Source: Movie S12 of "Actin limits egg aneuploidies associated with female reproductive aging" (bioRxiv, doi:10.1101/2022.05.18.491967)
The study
The authors ask how actin filaments and microtubules affect sister chromatids in mouse eggs when cohesin, the complex that links sisters at their centromeres, is reduced. They remove the cohesin subunit Rec8 with TRIM-Away: eggs expressing TRIM21 are injected with an antibody against Rec8, which sends the protein for degradation. Cytoskeletal drugs are added beforehand.

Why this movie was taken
It is the solvent (DMSO) control for eggs treated with SiR-Tubulin, a drug that stabilises microtubules. It shows one live egg from a young mouse, arrested in metaphase II, injected with concentrated Rec8 antibody intended to degrade Rec8 fully. Magenta is H2B-mRFP, marking chromosomes; the spindle and cell outline are not labelled. Single panel, confocal Z-stacks (about 40 µm deep, 1.5 µm steps; how they are projected here is not stated), every 5 min, with a printed clock from 0 to 180 min. Scale bar 10 µm.

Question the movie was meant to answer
How do the arrangement and position of the chromosomes behave over three hours after Rec8 degradation, when microtubules have not been drug-stabilised?

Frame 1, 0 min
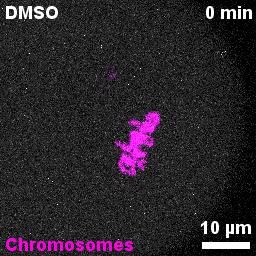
A mouse egg arrested in metaphase II normally holds 20 chromosomes at the spindle equator, each a pair of sister chromatids joined at the centromere by Rec8-cohesin. Spindle microtubules attach to sister kinetochores and pull them toward opposite poles; cohesin resists, and the resulting tension stabilises correct attachments. The arrest normally lasts until fertilisation, when Emi2 is destroyed, the APC/C is released and separase cuts Rec8. Here TRIM21 and the Rec8 antibody are meant to remove that link without lifting the arrest, so any separation would not require anaphase signalling. With dynamic microtubules in DMSO, the experiment asks where chromatids go once they are untied.

At the clock's zero, the chromosomes still form one plate, about 13 µm long and 5–6 µm across, so the egg still looks metaphase-like and most sisters are probably still paired. The plate is ragged, however: H2B-mRFP shows short chromosome segments jutting from both faces and gaps near one end. These could be arms hanging off the plate, a slight tilt of the spindle, or the first loosening of cohesion; individual sisters cannot be resolved here. A faint H2B patch lies well away from the plate, possibly stray chromatin or polar body DNA, but its identity is unclear.

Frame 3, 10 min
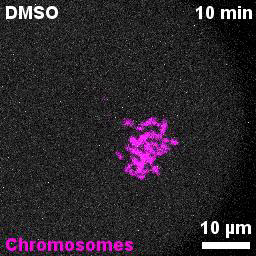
The metaphase plate is coming apart, as expected if enough Rec8 has gone that cohesin no longer holds sisters against spindle pull. Within 10 minutes the main chromosome mass broadens from 5–6 µm to roughly 9 µm while staying about 13 µm long. A small H2B-mRFP body near one end is already separate at 5 minutes, and by 10 minutes others lie off or project from both faces. These are probably single chromatids, though sisters are still not resolved individually.

Loss from both faces suits sisters pulled toward opposite poles, but two clean sets do not form as in anaphase. Cohesion is probably failing chromosome by chromosome. An untied chromatid also loses the tension that stabilises its attachment, so Aurora kinase activity may let it detach and reattach.

The distant H2B patch also shifts relative to the plate, so rotation of the egg or spindle may add to the apparent broadening; it would less easily explain the newly isolated bodies.

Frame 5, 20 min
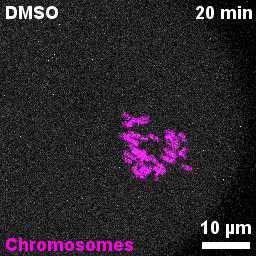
The separation has become partly ordered: many chromatids now lie in two groups, probably drawn toward opposite spindle poles. By 15 minutes the broadened plate has opened into short H2B-mRFP rods, many lying side by side along the presumed spindle axis, and by 20 minutes a gap of about 3–4 µm divides a larger group from a smaller one. This looks more anaphase-like than my last note suggested, though the groups are unequal, still linked at one end, and trailed by single bodies between and beyond them. That fits sisters losing Rec8 at different times, without separase cutting them all at once.

The body ahead of one face at 10 minutes is no longer clearly isolated, probably because other chromatids have caught up with it.

A plate tilted end-on could also look like a ring with a central hole, but the parallel rods favour real separation. Without a spindle label, the poles remain inferred.

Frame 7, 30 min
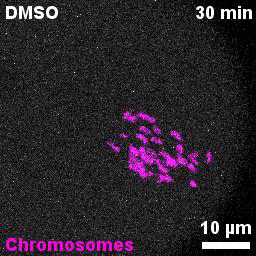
The chromatids are scattering along the spindle, and the two-group arrangement has not held. Both groups were still recognisable at 25 minutes, but by 30 minutes H2B-mRFP rods fill the gap between them and the set has lengthened from about 18 to 21 µm, with single bodies beyond both ends. About a dozen separate short rods are now visible beside one remaining clump, consistent with many sisters having come apart. My comparison with anaphase at 20 minutes was too strong: anaphase groups would normally keep moving apart.

The set lengthens within about 10° of the direction that was perpendicular to the original plate, so this is very probably the spindle axis. Most free rods lie roughly parallel to it, suggesting that spindle microtubules still hold and orient them, rather than leaving them to drift. Chromatids without a sister pulling back probably lose and regain attachments, so some may move back toward the equator or switch poles. Rotation of the spindle could also have closed the gap in this view, but would less easily explain the newly separated rods.

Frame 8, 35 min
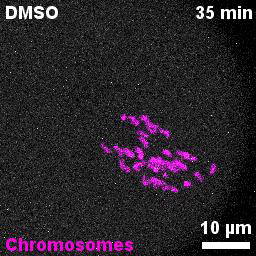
The chromatids keep shuffling and spreading along the spindle without being sorted to either pole. Over five minutes the dense clump breaks up: several H2B-mRFP rods now lie separately where it stood, and a smaller cluster sits nearer the middle of the set. This suggests that more sisters have come apart or that neighbours have slid past each other. The set lengthens again, from about 21 to 24 µm, while staying 12–13 µm wide, so the net spread is along the presumed spindle axis.

If I have matched them correctly between frames, the outermost bodies at the two ends shift by roughly 2–2.5 µm, partly sideways, while a lone body near one end moves about 1 µm back toward the rest. Rotation of the spindle could explain some of this, but not neighbours moving in different directions. Many rods now line up end to end in rough files along the long axis, probably following microtubule bundles. That supports unpaired chromatids repeatedly changing attachments on dynamic microtubules, though kinetochores are not visible here.

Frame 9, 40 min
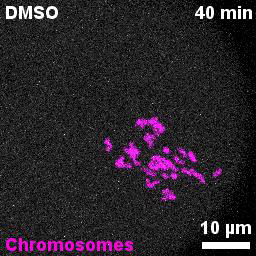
The chromatids keep rearranging while the lengthening of the set slows: it gains only about 1 µm, to about 25 µm, so there is still no net segregation to the poles. What changes is local grouping. The file of H2B-mRFP rods along one flank splits into a bent body and a compact group about 2 µm farther out. Near the opposite flank, a string of rods about 10 µm long contracts to roughly 6 µm, and several rods near one end bunch together. The central clump shortens while a short file now lies beside it, perhaps drawn from it. The outermost bodies shift by only about 1 µm.

The parallel alignment I stressed at 35 minutes is weaker now, with several bodies bent or turned across the long axis. Chromatids probably swing or slide as they change microtubule attachments, carried by unequal forces. Tilting of the spindle could foreshorten some rods and overlap others, so bunching need not mean physical contact, and certainly not restored cohesion.

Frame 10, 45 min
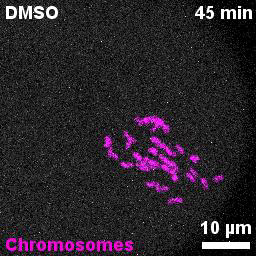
The chromatids are still being reshuffled without net separation toward the poles: the set spans about 25–26 µm, hardly more than at 40 minutes, while its interior is rebuilt. The central clump opens into two smaller groups with a narrow gap between them, and the long H2B-mRFP file near one end breaks into separate short rods. Alongside the centre, several rods now form an oblique file about 6 µm long.

Many rods again lie close to parallel, so the loss of alignment I noted at 40 minutes was brief, or partly a matter of viewing angle. Recovery within five minutes suggests that microtubules still capture and orient chromatids, probably through repeated release and reattachment. One flank keeps a curved band of chromatids about 7 µm long, perhaps following the outer edge of the spindle, though that edge is unlabelled.

A change in spindle tilt could make rods look longer and better aligned. Several chromatids cannot be matched confidently between frames, so individual paths and speeds remain uncertain.

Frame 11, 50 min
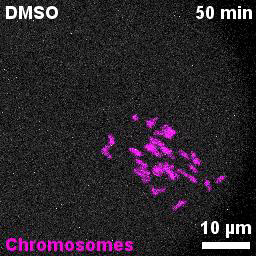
The chromatids are still exchanging positions within a set that keeps nearly the same length, about 26 µm, so free sisters are moving without being sorted into two poleward groups. The outermost ones may nevertheless have reached the poles: in a companion egg whose microtubules were stabilised and labelled with SiR-Tubulin, the spindle is only about 20–23 µm long. The clearest change is on one flank, where the curved H2B-mRFP band breaks into a small isolated body, a second body and a compact clump. My suggestion that it followed the spindle edge now looks weaker; it was probably several chromatids briefly in line.

In the interior, rods regroup into two clusters with a narrow gap running roughly along the long axis. A gap in that direction is not the poleward split expected of anaphase. Most interior rods remain close to parallel, suggesting continued microtubule guidance, but an outlying rod on the other flank swings by roughly 40° and now lies across them, perhaps because it is held at only one point or has lost its attachment. The outermost bodies at both ends shift only about 1–2 µm, so wholesale spindle rotation is unlikely to explain the larger interior changes.

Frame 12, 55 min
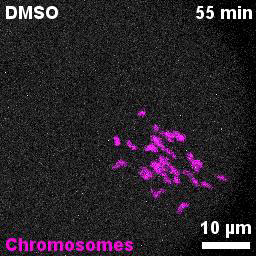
The chromatids still move independently within a set that neither lengthens nor resolves into poleward groups; its overall span stays close to 25 µm. At one end, two H2B-mRFP bodies that were nearly touching now lie roughly 5 µm apart. If matched correctly, one has moved only about 1 µm, while the other has travelled about 3–4 µm alongside and back toward the set, and turned. Two neighbours behaving so differently suggests that each is held by its own microtubules, with one probably changing attachment.

At the opposite end, the two outermost rods swing toward the long axis with little displacement, consistent with microtubules reorienting them. The outlying rod that turned across the axis at 50 minutes remains there, now bent, so reorientation is not universal. Inside, the flank clump opens out lengthwise, whereas another becomes compact and rounded. A change in depth or viewing angle could produce some of these shape changes, but less easily the separation of the end pair.

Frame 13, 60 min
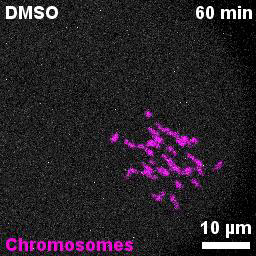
Chromatids near the ends and one flank are moving back toward the spindle's middle while the crowded interior opens, so traffic still runs both ways and the overall span changes little, to about 24 µm. If matched correctly, a rod near one end moves about 3 µm inward, and one of the pair at the opposite end returns by about 2 µm while its partner shifts nearly 3 µm and turns across the axis. Chromatids lacking a sister could be carried inward by plus-end-directed motors or pushing on their arms, but H2B cannot distinguish these.

The central clump resolves into short H2B-mRFP rods and files, and two rounded groups lengthen along the axis. The bent flank rod swings much closer to that axis as it moves about 2 µm inward, so its crosswise position was temporary, consistent with recapture by microtubules. Spindle tilt could shorten the set, but would not readily turn these rods in opposite ways.

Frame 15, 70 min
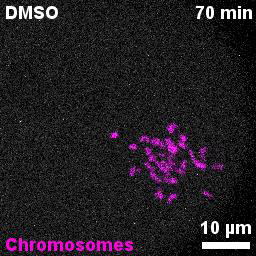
The chromatids lose much of their shared direction while the set keeps its outline, about 23–25 µm long and 14–15 µm across the presumed spindle axis, so there is still no poleward sorting. The interior rods, spaced and mostly parallel at 60 min, point in several directions from 65 min and form a denser tangle near the middle by 70. Unpaired chromatids probably keep losing and regaining microtubule attachments, so their guidance is intermittent. H2B-mRFP and the cytoplasmic background fade together over this interval, probably because the egg changed depth, so some of the tangle may be poorer resolution.

Individual paths still diverge. If matched correctly, the outlying body on one flank moves about 5–6 µm inward and along the set, whereas a rod near the opposite flank travels steadily outward by about 3 µm, leaving its neighbours behind. Two nearby H2B-mRFP bodies appear as one at 65 min but lie 2–3 µm apart again at 70 min, so that merger was contact or overlap, not renewed cohesion.

The end bodies barely shift but turn. Rolling of the spindle about its long axis could explain part of the crowding.

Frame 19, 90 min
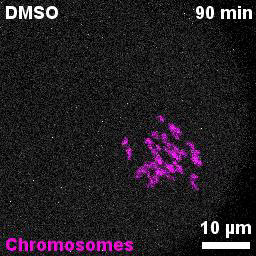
The chromatids are gathering inward from several sides, so for the first time the set clearly shortens, from 24–26 µm at 70–75 minutes to about 18 µm, and becomes more nearly as broad as it is long. Most of one end draws in by 85 minutes. A lone chromatid beyond it barely approaches until then, but by 90 minutes a matching body lies about 5 µm closer in. If it is the same one, it probably attached to, or was caught by, moving microtubules; pushing on its arms is also possible. The opposite end creeps inward by 2–3 µm.

This is not return to a plate. A file of H2B-mRFP rods about 8 µm long forms along one flank by 80 minutes and breaks up by 85, while the crowded interior reopens into largely parallel rods. The disorder I noted at 70 minutes was therefore temporary, and microtubules probably still guide many chromatids.

Spindle shortening or tilt could contribute to the compaction. H2B-mRFP and cytoplasm are both dimmest at 75–80 minutes and only partly recover by 90, so the egg probably shifted in depth and a faint end chromatid could also have dropped from view.

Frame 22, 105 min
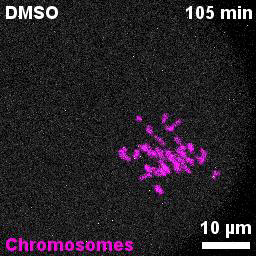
Many chromatids now collect in a crowded central band while others leave it, so the inward gathering I saw at 90 minutes has not lasted: the whole set lengthens again, from about 17 µm at 95 minutes to 21 µm at 105. The interior draws together by 95 minutes, briefly forms two uneven rows by 100, and by 105 makes a ragged band about 12–13 µm long. It could reflect partial congression without sister tension, but a turn of the unlabelled spindle could also produce it, and its rods are too disordered to call a plate.

Departures are faster. If matched correctly, one chromatid moves nearly 3 µm off the band between 100 and 105 minutes; a flank body newly isolated at 105 may have moved 4–5 µm or come from another depth. On the other flank, two H2B-mRFP bodies that look joined at 95 and form a V at 100 are apart again by 105, so probably only touched. Unpaired chromatids probably still switch microtubule attachments.

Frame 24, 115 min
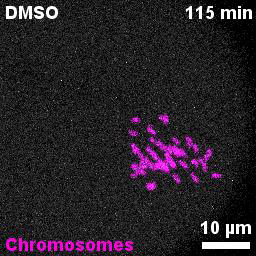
The central band dissolves as chromatids spread and line up again, so it was brief crowding or a passing view of the spindle, not a stable partial congression. At 110 minutes its interior forms two dense clumps with a narrow gap between them. By 115 minutes these have opened into H2B-mRFP rods and files, many sharing one oblique direction, within about 10° of the direction they shared between 30 and 60 minutes. That order probably comes from microtubules again capturing and orienting unpaired chromatids along a spindle axis that has turned little in this view, since rods without attachments should not align so quickly or so consistently.

Traffic still runs both ways. If matched correctly, a body newly isolated at 110 minutes moves another 2 µm outward, a rod at the opposite side leaves the crowd by almost 3 µm, and a third returns inward by about 3 µm. The far outlying chromatid stays within 1 µm of its place but turns, perhaps still tethered.

Spindle rotation could align many rods at once, but less easily explains these opposing paths. The set is about 22 µm long and 14–15 µm wide, with no poleward sorting.

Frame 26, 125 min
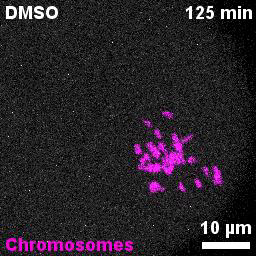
The interior chromatids crowd together again while a few stay apart at one side, so the set is rearranged but still not sorted to poles. The parallel order at 115 minutes is lost by 120, when most H2B-mRFP rods overlap in a mass about 13 µm long. By 125 minutes it has drawn into a tighter clump, with a space between it and the outlying bodies. Unpaired chromatids probably regain attachments only briefly; a tilt of the unlabelled spindle could also stack the rods in this view.

Two flank chromatids, if matched correctly, move outward together by 1.5–2 µm, mostly before 120 minutes. The far outlying body turns by nearly a right angle and now appears about 4 µm long, up from 2 µm, within about 1 µm of its place. It may be a chromatid seen lengthwise or joined by another, so I cannot claim it is one tethered chromatid.

The overall span falls only from about 22 to 19–20 µm, because the outlying bodies stay out while the interior tightens.

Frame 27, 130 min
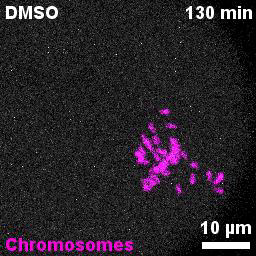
The far outlying body comes apart into an angled rod and a smaller body about 2.5 µm away, so the 4 µm body at 125 minutes was probably two chromatids lying end to end. This strengthens my doubt about a single tethered chromatid turning in place. A second chromatid probably joined the outlier earlier, or came into line with it, and the pair now move independently; no restored cohesion is needed.

The tight interior clump also loosens within five minutes. Its H2B-mRFP signal redistributes into a ragged oblique band, with separate rods and gaps along one flank, while two flank bodies gather into one clump. A rod newly isolated near one end may have moved about 4 µm, but its match is uncertain. Other chromatids, if matched correctly, shift only 1–1.5 µm in differing directions, which spindle tilt alone would not readily explain. Unpaired chromatids probably still exchange microtubule attachments, without poleward sorting.

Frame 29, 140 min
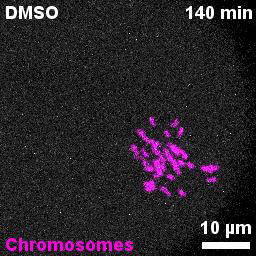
The unpaired chromatids regain a shared direction after brief crowding, again without sorting to the poles. At 135 minutes much of the interior forms a loop around a small gap; by 140 this has opened into oblique H2B-mRFP rods and files, many roughly parallel. Microtubules have probably recaptured and oriented them. The loop could also be spindle tilt placing chromatids around its axis in view.

The three outlying bodies merge into one block at 135 minutes, then reappear as a 4 µm body and a separate rod, having moved about 2 µm toward the main set. The longer body is probably two chromatids end to end, supporting the pairing by contact I suggested at 130 minutes. At another edge, two chromatids move inward by 2–3 µm if matched correctly, meeting and then separating. A compact clump nearby stays within about 1 µm of its place, so not all travel together. The overall span falls from about 21 to 19 µm as the outlying bodies move in.

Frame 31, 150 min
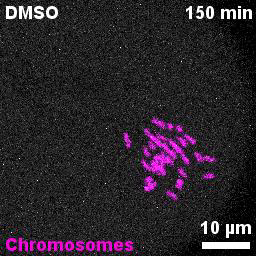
The unpaired chromatids line up more strongly while a dense cluster stays crowded beside them, so microtubule guidance probably acts on only part of the set at a time. Much of the interior is packed together at 145 minutes. By 150, H2B-mRFP rods form long, parallel oblique files, one about 8 µm long, and several rods along one edge turn into a similar direction, the same one shared at 115 and 140 minutes. Rotation could reveal such files, but it less easily explains these changes alongside the persistent cluster.

Individual paths still differ. One flank chromatid, if matched correctly, moves steadily outward by about 2.5 µm and is now isolated. On the far side, the 4 µm outlier shifts by about 2 µm, then appears as two angled bodies. This fits the end-to-end pair I proposed, though a nearby rod may have joined it. The neighbouring outlier moves only about 1 µm. With its isolated bodies the set spans about 20 µm, but most chromatids are now spread no farther along the shared direction than across it, still without poleward groups.

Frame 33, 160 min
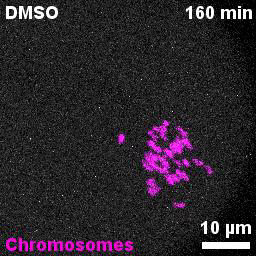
The unpaired chromatids lose their shared direction again and gather into several clumps, still without sorting to the poles. The long H2B-mRFP files break into shorter, mostly oblique rods by 155 minutes; by 160 the interior holds compact clumps, one looped around a small gap. The alignment at 150 minutes was therefore brief, consistent with chromatids repeatedly losing and regaining microtubule attachments. Spindle tilt could contribute, since the lone flank chromatid also looks shorter, about 2.3 instead of 3.3 µm, while drifting roughly 1 µm outward.

Tilt less easily explains individual behaviour. If matched correctly, one edge chromatid moves about 2.5 µm outward by 155 minutes and then stays put, as if pulled or pushed briefly and then held, while rods just inside it join a clump. On the far side, three outlying bodies become two by 155 minutes, through overlap or departure, so I can no longer follow the end-to-end pair. The overall span stays about 18–20 µm.

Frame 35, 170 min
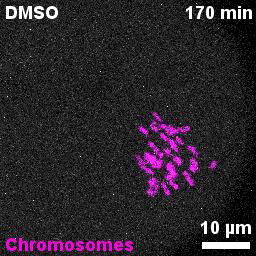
Two stray chromatids appear to be captured and drawn back into the set. Between 160 and 165 minutes the lone flank chromatid and the isolated rod at one end each turn by nearly a right angle, so that both now point at the main group. The flank chromatid also shifts about 3 µm, partly inward, as it turns; the end rod shifts only about 1.5 µm. By 170 minutes neither is isolated: the end rod, if matched correctly, has moved another 3 µm or so inward, while the flank chromatid has probably joined the nearby crowd or left the imaged depth. Mouse chromosomes carry their kinetochore near one end, so turning toward the group and then moving in fits a microtubule capturing that end and pulling, although the order is resolved only for the end rod. Rigid spindle rotation would not turn both toward the group.

Meanwhile the interior clumps open into short, largely parallel oblique H2B-mRFP rods, another return of shared guidance. Traffic is not all inward: a rod emerges about 2 µm beyond the opposite end, and the far outlier stays within about 1.5 µm of its place. The set is about 17–18 µm across, with no poleward groups.

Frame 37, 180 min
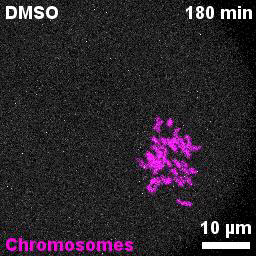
The unpaired chromatids crowd and lose their shared direction once more, while individuals still leave and return. The parallel H2B-mRFP rods at 170 minutes draw closer but stay aligned at 175, and by 180 most overlap in irregular clumps, with a ragged row along one side. Spindle tilt could add to this overlap.

At one edge, a rod moves outward by about 1.5 µm and then 3 µm, if matched correctly, and ends alone, turned across its earlier direction. Microtubules probably pushed or pulled it out, but its sideways pose does not show which. The far outlier creeps inward by about 1 µm by 175 minutes and is gone at 180, having either joined the set or left the imaged depth, so its long stay apart was not permanent tethering.

After three hours the chromatids form neither a plate nor two poleward sets. They have, however, drawn in along the original spindle axis: apart from the lone rod the set is now somewhat wider across that axis than along it, though still more than twice as deep as the first plate. Partial return toward the equator or tilting of the spindle could both give this. Repeated scattering and regrouping fits free sisters exchanging attachments on dynamic microtubules, but only comparison with SiR-Tubulin eggs can test that dependence.

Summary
In a metaphase II egg, Rec8-cohesin holds sister chromatids together against the pull of spindle microtubules, and the resulting tension stabilises their attachments. At 0 min the chromosomes still form one ragged plate about 13–14 µm long. It loosens by 10 min and opens into two unequal groups by 20 min, probably as Rec8 loss lets sisters part at different times; proteasomal depletion is gradual rather than immediate (PMC12618256). This anaphase-like stage fails: by 30 min H2B-mRFP rods fill the gap, and the set spreads perpendicular to the old plate to 25–26 µm by 40–50 min, far enough for the outermost chromatids to have probably reached the poles. Individual chromatids then move in and out, turn, meet and part, probably because those without sister tension repeatedly lose and regain microtubule attachments. The set shortens to 17–18 µm by 90–95 min, lengthens again to about 22 µm by 110–115, and then slowly draws in. Shared alignment returns at 115, 140, 150 and 170 min, each time giving way to crowding. At 180 min there is neither a plate nor two poleward sets.

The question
After Rec8 antibody injection, the chromosomes lose their plate, scatter, and keep changing position for three hours. The movie answers this clearly for overall arrangement: compare the plate at 0 min, brief groups at 20 min, scattering at 30–50 min, and unsorted sets at 70, 130 and 180 min. It answers only partly for individual positions, because many matches between 5-min frames are uncertain, spindle tilt is unknown and sisters cannot be identified. In the companion SiR-Tubulin egg the chromosomes stay in one plate for about two hours and then loosen, with only one or a few leaving, which suggests that dynamic microtubules drive the scattering. With one egg of each kind examined, and neither Rec8 nor the spindle labelled here, this movie alone cannot prove that, nor that Rec8 loss is the cause.

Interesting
Free chromatids spread along the spindle and then partly gather: their spread along the original axis rises about fourfold by 45 min and falls by almost half by 180, while their spread across it hardly changes. Arm-pushing motors may return chromatids, or the spindle may shorten or tilt. The dip at 80–95 min is less certain, because H2B and cytoplasm dim together around 75–80 min, and another DMSO egg in the study, the SiR-Actin control, does not gather. I am fairly sure of the overall trend in this view, but not of its cause; tracking labelled poles in 3D would separate these.

Alignment comes and goes across many chromatids (115, 140, 150 and 170 min, with crowding at 125, 160 and 180). It returns each time to directions within about 10° of each other, so a lasting spindle axis probably guides them and large rotation within the view is unlikely; bundles may reorganise, or the spindle may tilt in depth. My confidence is moderate for the pattern and low for the mechanism; faster 3D imaging with labelled microtubules would tell.

Two isolated chromatids turn toward the group by 165 min, one already shifting as it turns, and the other probably moves inward by 170, as if captured by the kinetochore end. Confidence is low, with only two cases. Labelled kinetochores would show which end leads, and Aurora inhibition would test whether attachment turnover is needed.

